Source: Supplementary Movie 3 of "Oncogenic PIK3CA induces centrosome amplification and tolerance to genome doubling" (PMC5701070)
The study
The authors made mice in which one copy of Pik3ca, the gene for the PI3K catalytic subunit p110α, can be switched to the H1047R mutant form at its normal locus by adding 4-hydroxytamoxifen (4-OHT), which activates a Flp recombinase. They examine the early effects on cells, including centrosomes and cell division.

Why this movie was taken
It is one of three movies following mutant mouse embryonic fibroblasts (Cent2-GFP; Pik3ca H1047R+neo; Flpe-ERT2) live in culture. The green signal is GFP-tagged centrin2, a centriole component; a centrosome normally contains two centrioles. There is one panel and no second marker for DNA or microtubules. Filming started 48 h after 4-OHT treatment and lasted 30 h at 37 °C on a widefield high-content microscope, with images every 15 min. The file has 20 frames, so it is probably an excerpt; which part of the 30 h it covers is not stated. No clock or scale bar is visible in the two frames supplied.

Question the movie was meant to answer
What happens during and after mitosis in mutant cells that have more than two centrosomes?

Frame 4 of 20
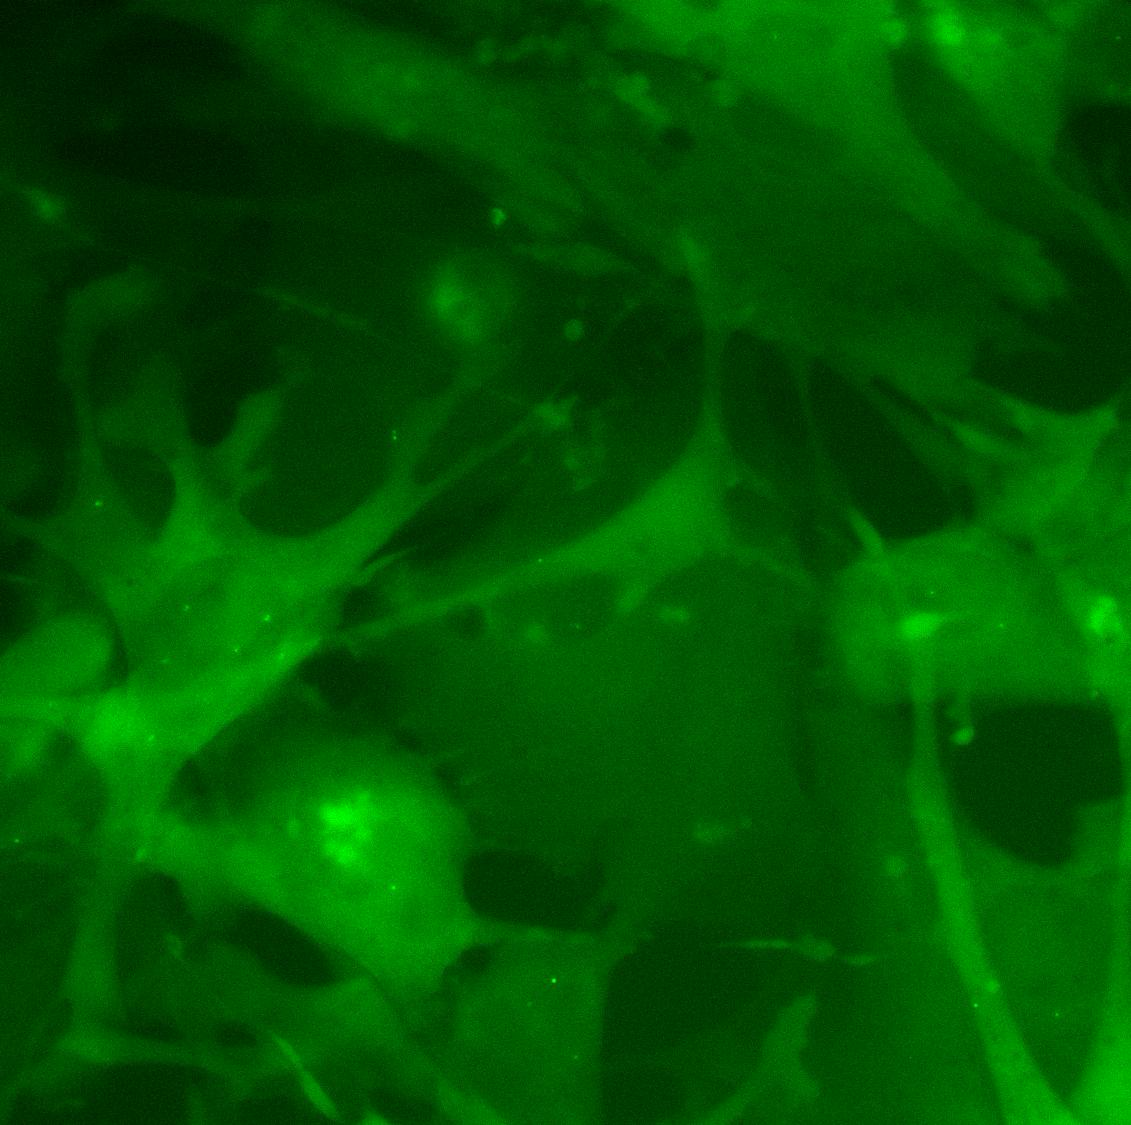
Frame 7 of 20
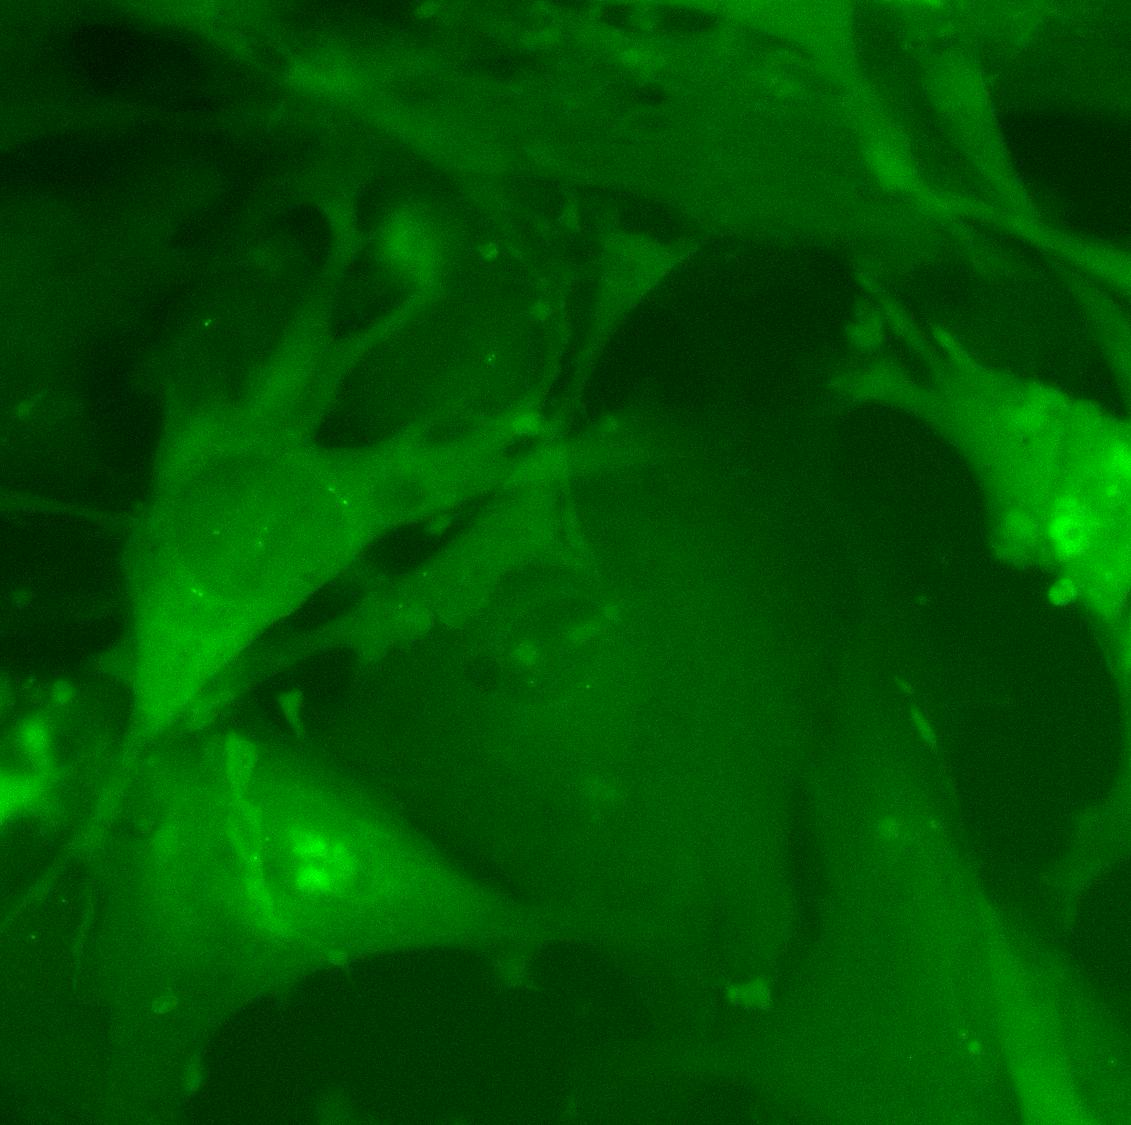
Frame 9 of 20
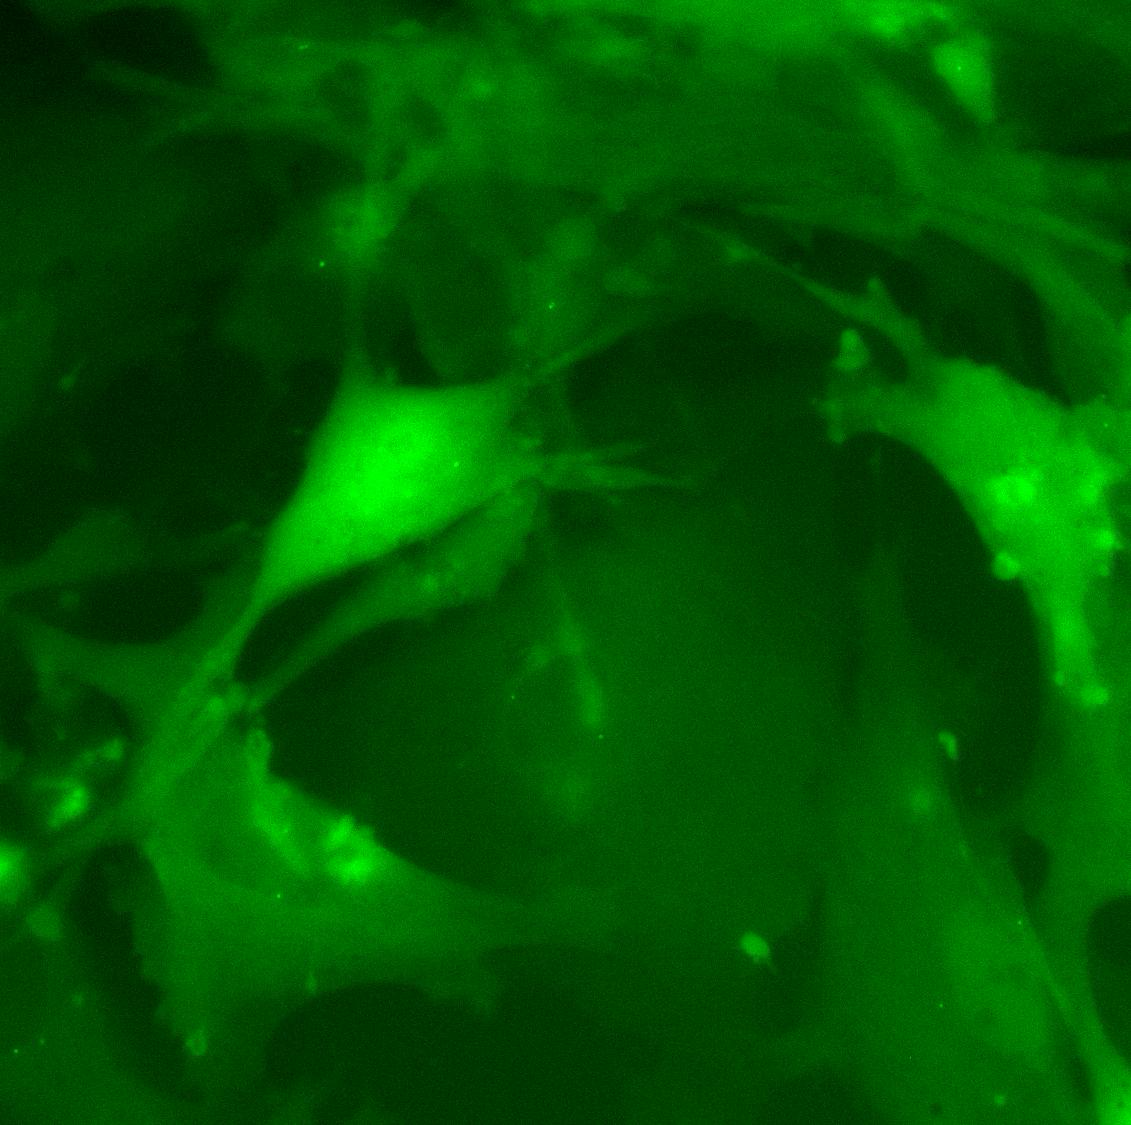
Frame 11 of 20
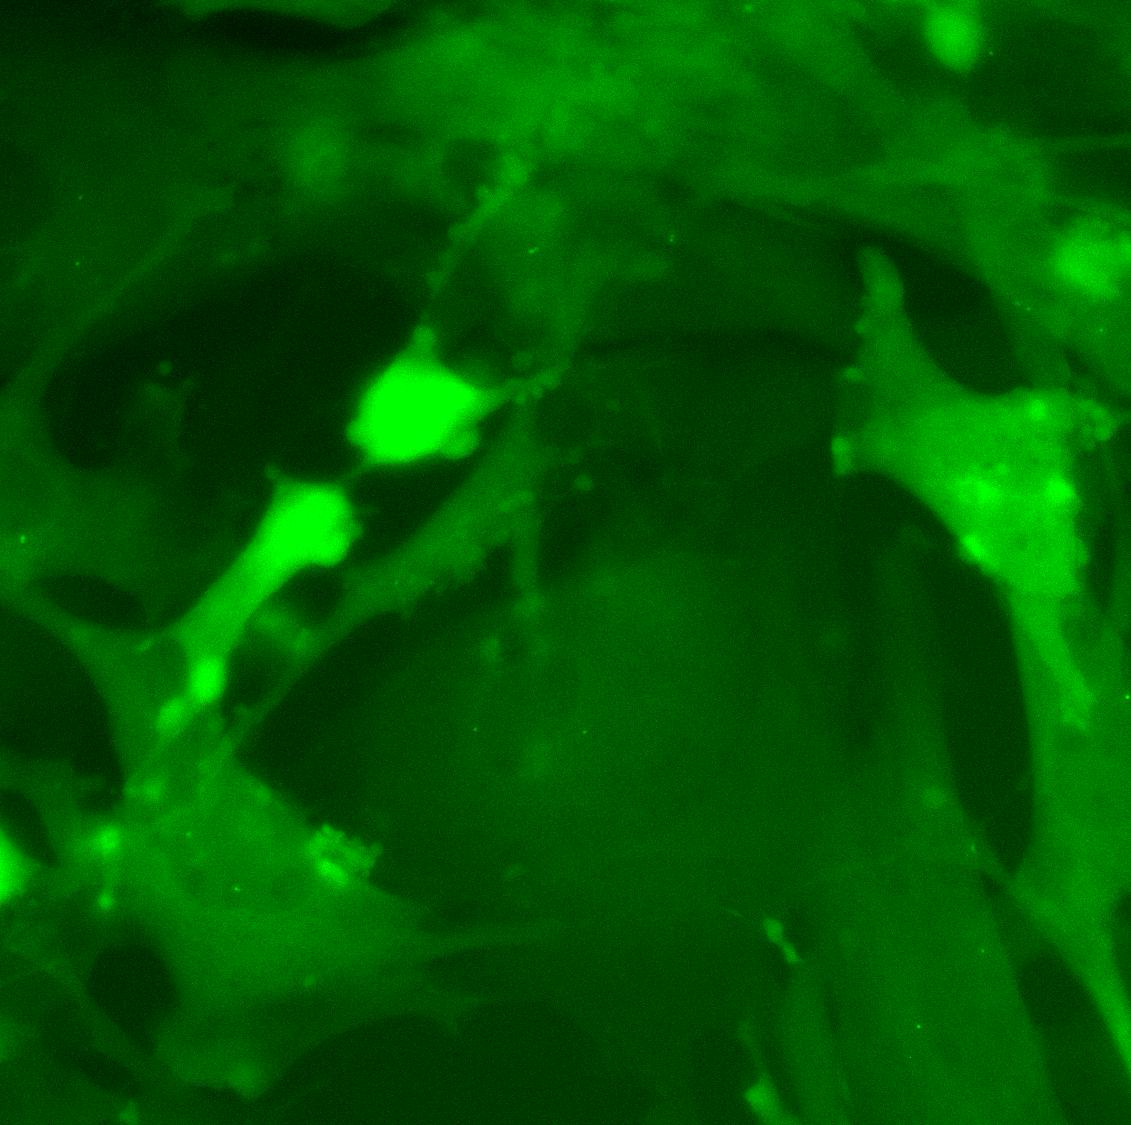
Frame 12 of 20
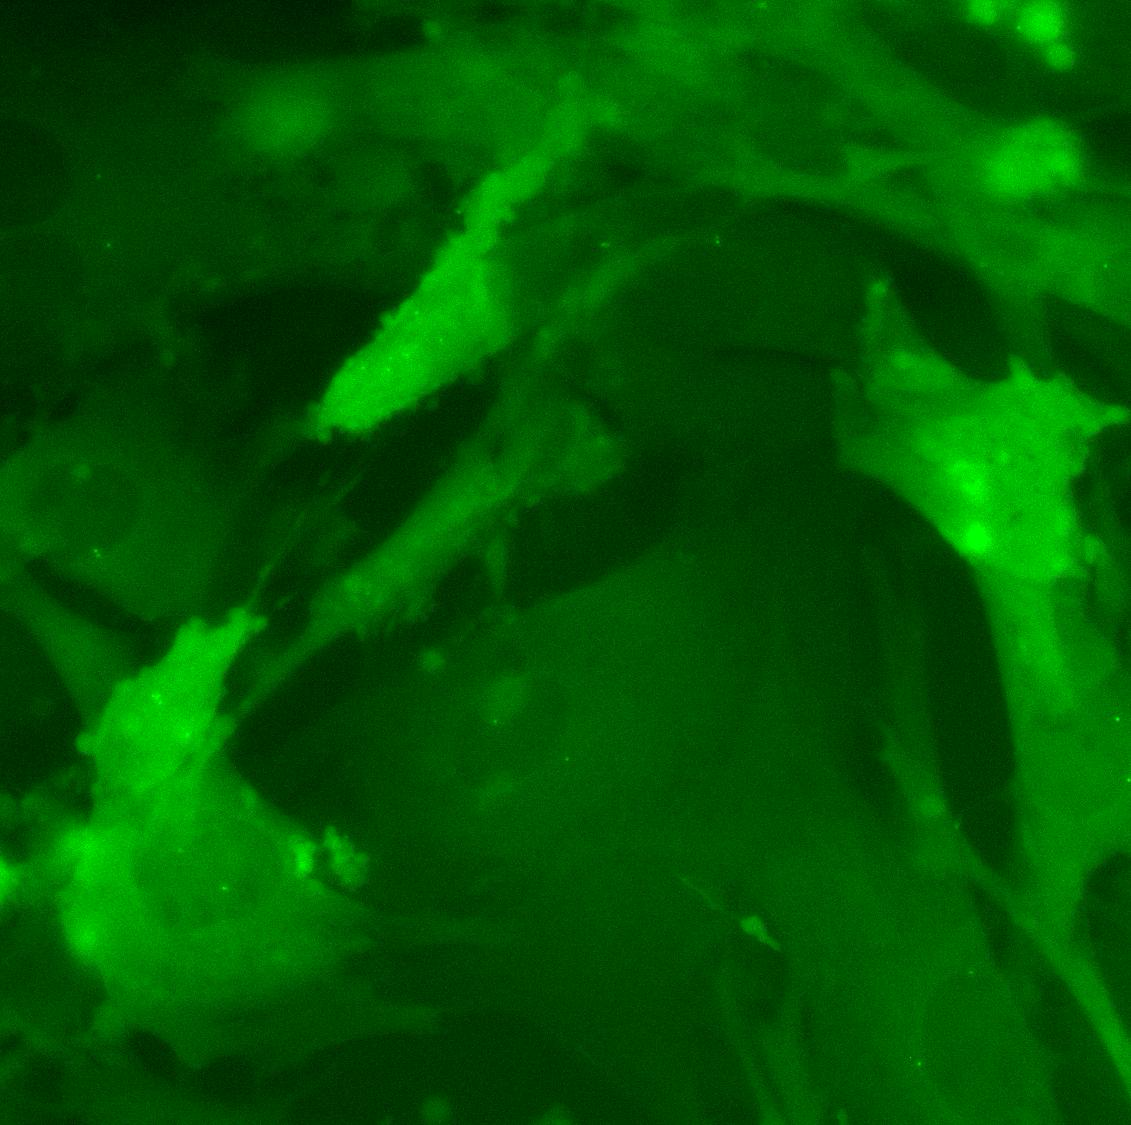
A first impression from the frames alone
Centrioles sit in about three groups around the nucleus before rounding, yet the cell divides in two along the line joining the outer groups. Seen: in frame 5 most points lie over or beside one side of the nucleus. By frames 7-8 they lie in about three places: one nuclear margin, the opposite margin (a short row), and one or two points between. In frame 11 two bodies lie roughly along the line joining the two opposite groups, and no third body appears. Known: extra centrosomes can form transient multipolar spindles that cluster into two poles. Inference: the two dominant poles may be set by centrosome positions before envelope breakdown, with the intermediate points captured later into one pole. Cell elongation is confounded with the same axis, and the centrioles are hidden in frames 10-11, so the clustering itself is unseen.

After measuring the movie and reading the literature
Extra centrioles group around nucleus before ordinary two-way division
In one mutant mouse cell, about seven visible centriole spots lay in three places around the nucleus, then mainly on two sides 15 minutes later, before the cell divided in two roughly along that direction, but a second cell did not match as well and neither shows that centriole position set the division.

The tests this idea most needs cannot be run: the centrioles are hidden during mitosis, there is no spindle marker, and few cells were filmed. The one available replication came out against a close match.

What is seen is this. A mutant fibroblast carries at least seven strong centrin2 points in frames 6, 7 and 8, well above noise. In frame 5 most lie over one side of the nucleus. In frame 7 they lie in three places: a pair at the right margin, a row at the opposite lower-left margin, and three points over the nucleus. That grouping is tighter than in 95% of random sets. It is one frame of one cell.

Frame 8 is different. The nucleus is still a visible oval, but no strong point remains between the outer groups: five lie on one side, two on the other. The gap is unusual against points scattered over a disc but not against points on the nuclear rim (p = 0.06-0.14), where centrioles are expected to lie. The arrangement therefore changes within 15 minutes, and its two-sidedness may be chance.

The cell rounds, saturates the detector and gives two bodies. The group axis is 3 to 23 degrees from the division axis, depending on the frame and on which points are used. The 3-degree value is the best case. Cell shape in frame 9 is 5-21 degrees away, so this cell cannot tell position from shape.

In Movie 1, the cell of Supplementary Fig. 10, the groups lie on an axis of 35 degrees before rounding, while the mitotic long axis is 17-19 degrees and the daughters' centrioles lie at 17-20. The rough match thus holds in one of two cells. Shape is not a dependable predictor either: in the second division here, the nearly round cell's long axis is about 60 degrees from the line joining the two bodies. Movie 2 cannot test the axis.

The paper already reports that extra centrosomes cluster and mutant cells divide. Live clustering of extra centrosomes is known (PMC5748979), as is prophase positioning of two centrosomes. The best account is ordinary prophase spreading followed by clustering, with the axis fixed by influences not resolved here. That prophase groups set the poles is untested.

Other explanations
A. Prophase positions set the two dominant poles (the reader's reading): about 15%, lowered. For: 3-23 deg match in 1 cell. Against: chance 0.03-0.26, best value depends on point choice; frame-8 gap not beyond a rim model (p=0.06-0.14); Movie 1 is 15-18 deg off, and its 4-left/1-2-right resolved pattern becomes 1-left/2-right in mitosis, though merging or focus may explain the counts.
B. Middle points captured late into one pole: about 10%. Against: no strong middle spot in frame 8. For: upper daughter has at least 3-4 spots where 2 were resolved, but splitting of unresolved pairs or another cell's spots also explains this.
C. Enough spots belong to an overlapping cell, or are not centrioles, to change the result: about 10%. Field is crowded and widefield. Against: seven spots in 3 of 3 frames moving with this nucleus.
D. Noise, saturation or export artefact in frames 6-8: under 3%. Spots 9-27 SD, cell unsaturated until frame 9.
Not exclusive, so they need not sum to 100%.

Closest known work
Nearest opened: PMC5748979 (passages). Centrin1-GFP tracking in tetraploid MCF10A; clustering mostly just before anaphase, slow search phase then HSET-driven phase starting at 7-8 um, aided by contractility. Same: extra centrosomes brought to two poles in living cells. Differs: mitotic tracking in epithelial cells; no prophase-group against division-axis comparison in passages read. What is left as new is only that comparison, in one or two fibroblasts, without a clear result.
PMC10791920 (opened, passages): RPE-1 cells place their two centrosomes on the shortest nuclear axis before envelope permeabilisation. Same: prophase position. Differs: two centrosomes.
PMC7262599 (opened, beginning): perinuclear actin coordinates centrosome separation before breakdown. Differs likewise.
PMC7250578 (opened, passages): symmetric or 3:1 clustering in tetraploid bipolar divisions, centrin-GFP. Differs: no grouping-axis test found.
PMC12121739 (abstract only): Myo10 promotes clustering through retraction-fibre adhesion in HeLa.
PMC2518815 could not be opened.

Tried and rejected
Whole-cell axis in frames 7-8 (masks merged with neighbours). Frame-10 axis as shape predictor (nearly round, about 30 deg off). Frame-9 centriole recovery (positives equal negatives). Lower daughter count (overlap). Movie 1 daughters by threshold (stayed merged); spot positions used instead. Movie 2 as three-groups-three-poles test: three bodies in frame 51, later an upper cell with more than one nucleus, but the seam near y=475 makes false spots. Second division in this movie: one dominant spot before rounding (22.8 SD, next 10.6 SD at a distance), so groups undefined; rounded shape did not predict its division (about 60 deg off), which counts against the shape account. Significance of the frame-8 gap: holds for a disc model, not for a rim model.

